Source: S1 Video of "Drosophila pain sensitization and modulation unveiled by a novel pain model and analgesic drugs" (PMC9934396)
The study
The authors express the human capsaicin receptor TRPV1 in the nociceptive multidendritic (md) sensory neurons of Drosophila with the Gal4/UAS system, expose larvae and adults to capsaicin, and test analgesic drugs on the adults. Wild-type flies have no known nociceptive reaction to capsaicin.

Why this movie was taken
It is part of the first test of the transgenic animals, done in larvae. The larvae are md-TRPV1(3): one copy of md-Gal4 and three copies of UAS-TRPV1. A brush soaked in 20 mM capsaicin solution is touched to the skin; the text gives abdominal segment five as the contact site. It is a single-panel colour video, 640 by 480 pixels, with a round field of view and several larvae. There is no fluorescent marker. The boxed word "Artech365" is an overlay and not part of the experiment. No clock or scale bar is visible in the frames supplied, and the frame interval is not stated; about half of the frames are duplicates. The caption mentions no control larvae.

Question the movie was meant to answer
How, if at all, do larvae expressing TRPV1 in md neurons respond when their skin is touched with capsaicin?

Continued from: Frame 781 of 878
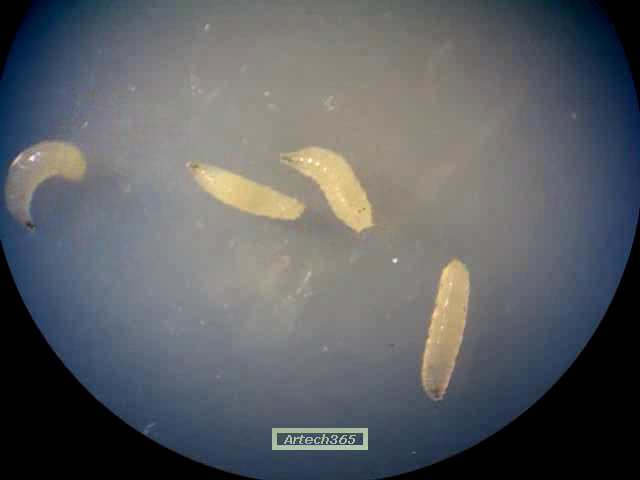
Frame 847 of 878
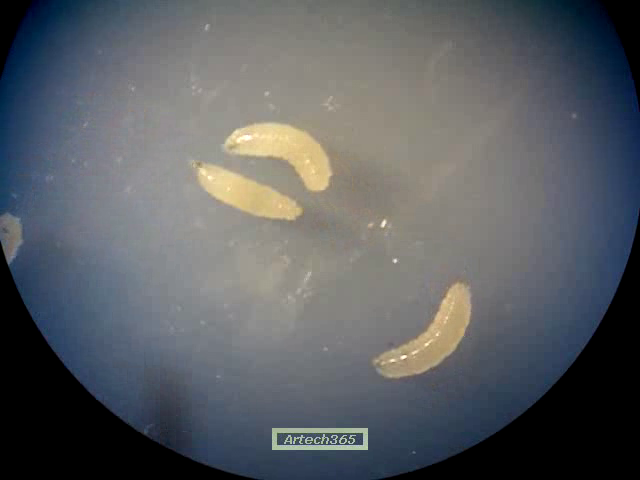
The brushed larva curls once more without the brush, then resumes crawling. Its rear sweeps quickly inward into a deep C and re-extends; the head probes, and the animal crawls on in an arch alongside the quiet larva. Its locomotor circuit and muscles can therefore still produce forward crawling after exposure, and no roll is seen. In other work, larvae with activated nociceptive circuits may crawl while still holding a C-shape (PMC5869015). The remaining bend thus fits lingering md drive through TRPV1, though ordinary turning would look much the same.

The leading larva, which the brush tip has not touched, opens its comma. Its mouthparts lead past the edge, and its rear is drawn after it in steady steps until it is almost out of view. Because it also made fast rear curls, the brushed larva's similar curl cannot by itself show continued nociceptor drive.

The long-quiet isolated larva draws in its head, bends it sharply to one side, then partly opens into a shallow arc, probably a head cast followed by a turn. The last larva barely moves. With no control animals shown, residual TRPV1-driven md firing remains possible but cannot be separated from spontaneous movement here.

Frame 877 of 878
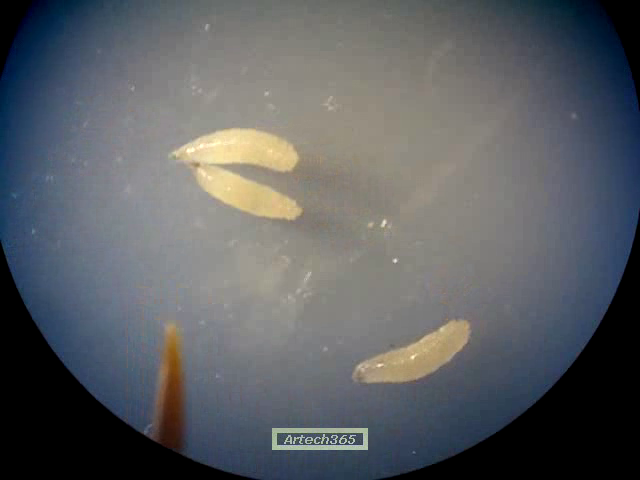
The three larvae still in view end the movie in ordinary crawling or quiet, while the leading larva, which the brush tip never touched, finishes leaving at the edge. The brushed larva swings its rear out until nearly straight, probably as its shortened inner-side muscles relax. It then extends its tapered head and draws its body forward, closing the gap beside the quiet larva's mouthparts. It has thus returned to a straight forward crawl without a roll. The quiet larva neither recoils nor turns, which again suggests that light contact is tolerated.

The isolated larva draws up its rear, stretches its head to a point, then rounds it off, as expected of a peristaltic stride with head probing. The blurred brush passes close by early on, apparently above the animal's level, and later comes into focus away from all larvae, so this stride needs no touch or capsaicin.

Overall, the brushed larva's repeated deep curling and half-turns about its long axis remain the best sign of TRPV1-driven md firing. The half-turns came only under the brush, and a larva never brushed also curled deeply, so the movie alone cannot separate capsaicin from touch, leverage or spontaneous turning.

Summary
In these larvae, md sensory neurons carry TRPV1, so capsaicin crossing the cuticle should depolarise them and recruit escape circuits that contract body-wall muscle. Times are frame numbers. Before contact (1–95), the larvae bent, probed and cast their heads, showing that curling needs no capsaicin. The brush tip then crossed the upper larva, which drew up its rear and crawled off (103–157), and overlapped its neighbour, which stayed put (153–175). A third larva, touched near mid-body, pulled in its head (261–281), recovered, and bent shallowly (281–337). With repeated contact it curled into a deep C and turned over by about half a turn, its mouthparts crossing its upper face (395–419). It swept its rear in rapidly (479–493), switched its bend to the other side (511–533) and turned over again while curled (559–563 and 575–597 probably; 603–611 clearly). It kept curling after the brush left (709–733), repeated fast rear curls (765–795) and then crawled on, still in view (801–877). The fourth larva, which the tip never touched, also curled deeply (697–725, 775–785) and crawled out.

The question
The movie answers this partly. One md-TRPV1 larva responded to the capsaicin brush with head withdrawal, repeated strong bending and half-turns about its long axis while curled (411–419, 603–611 the clearest). Bending also continued without contact (449–457, 709–733). This fits TRPV1-driven nociception, in which C-bending and rolling are linked but separable (PMC5869015). However, no complete 360-degree roll can be followed. Every half-turn happened with bristles on the body, and the curl seemed to flip as one piece, so the brush may have levered it. In a chemical nociception assay, only a full roll counted, bending and turning did not, and larvae touched by the applicator were excluded (PMC6790381). Brush overlap produced only crawling or nothing in two other larvae, though contact was unproven. The movie shows no control larvae and no vehicle-only touch, and a larva never brushed also curled. It therefore shows a vigorous response to the wet brush, but cannot assign it to capsaicin or TRPV1.

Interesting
1. The brushed larva's responses escalated from head withdrawal (281) to deep curling and turning over (395–419, 559–611). Its body stayed at about two thirds of its straight length during the half-turns, so the bend was not released. Capsaicin may have accumulated or the circuit sensitised, but contact force also varied. Confidence is moderate for the half-turns and low for their cause. Repeat fixed-force touches with capsaicin or vehicle, then withdraw the brush and see whether rotation continues.

2. Bending outlasted contact (709–733) and rear curls recurred without the brush (765–795), yet the same larva then crawled forward (801–877). Residual capsaicin or persistent circuit activity could explain the curling; declining drive or TRPV1 desensitisation could permit crawling. Confidence is moderate for persistence and low for mechanism. Rinse larvae after touch, or silence md neurons optogenetically, and time recovery.

3. The fourth larva curled deeply (697–725) and made a fast rear curl (775–781), although it can be followed throughout its time in view and the brush tip never touched it. It did lie against the neighbour that the brush had overlapped, and the brushed larva's head reached the pair (369–383), so transfer of capsaicin is possible; spontaneous turning is the simpler explanation. Confidence is moderate that it was not brushed and low for the cause. Test dyed vehicle and untouched siblings.

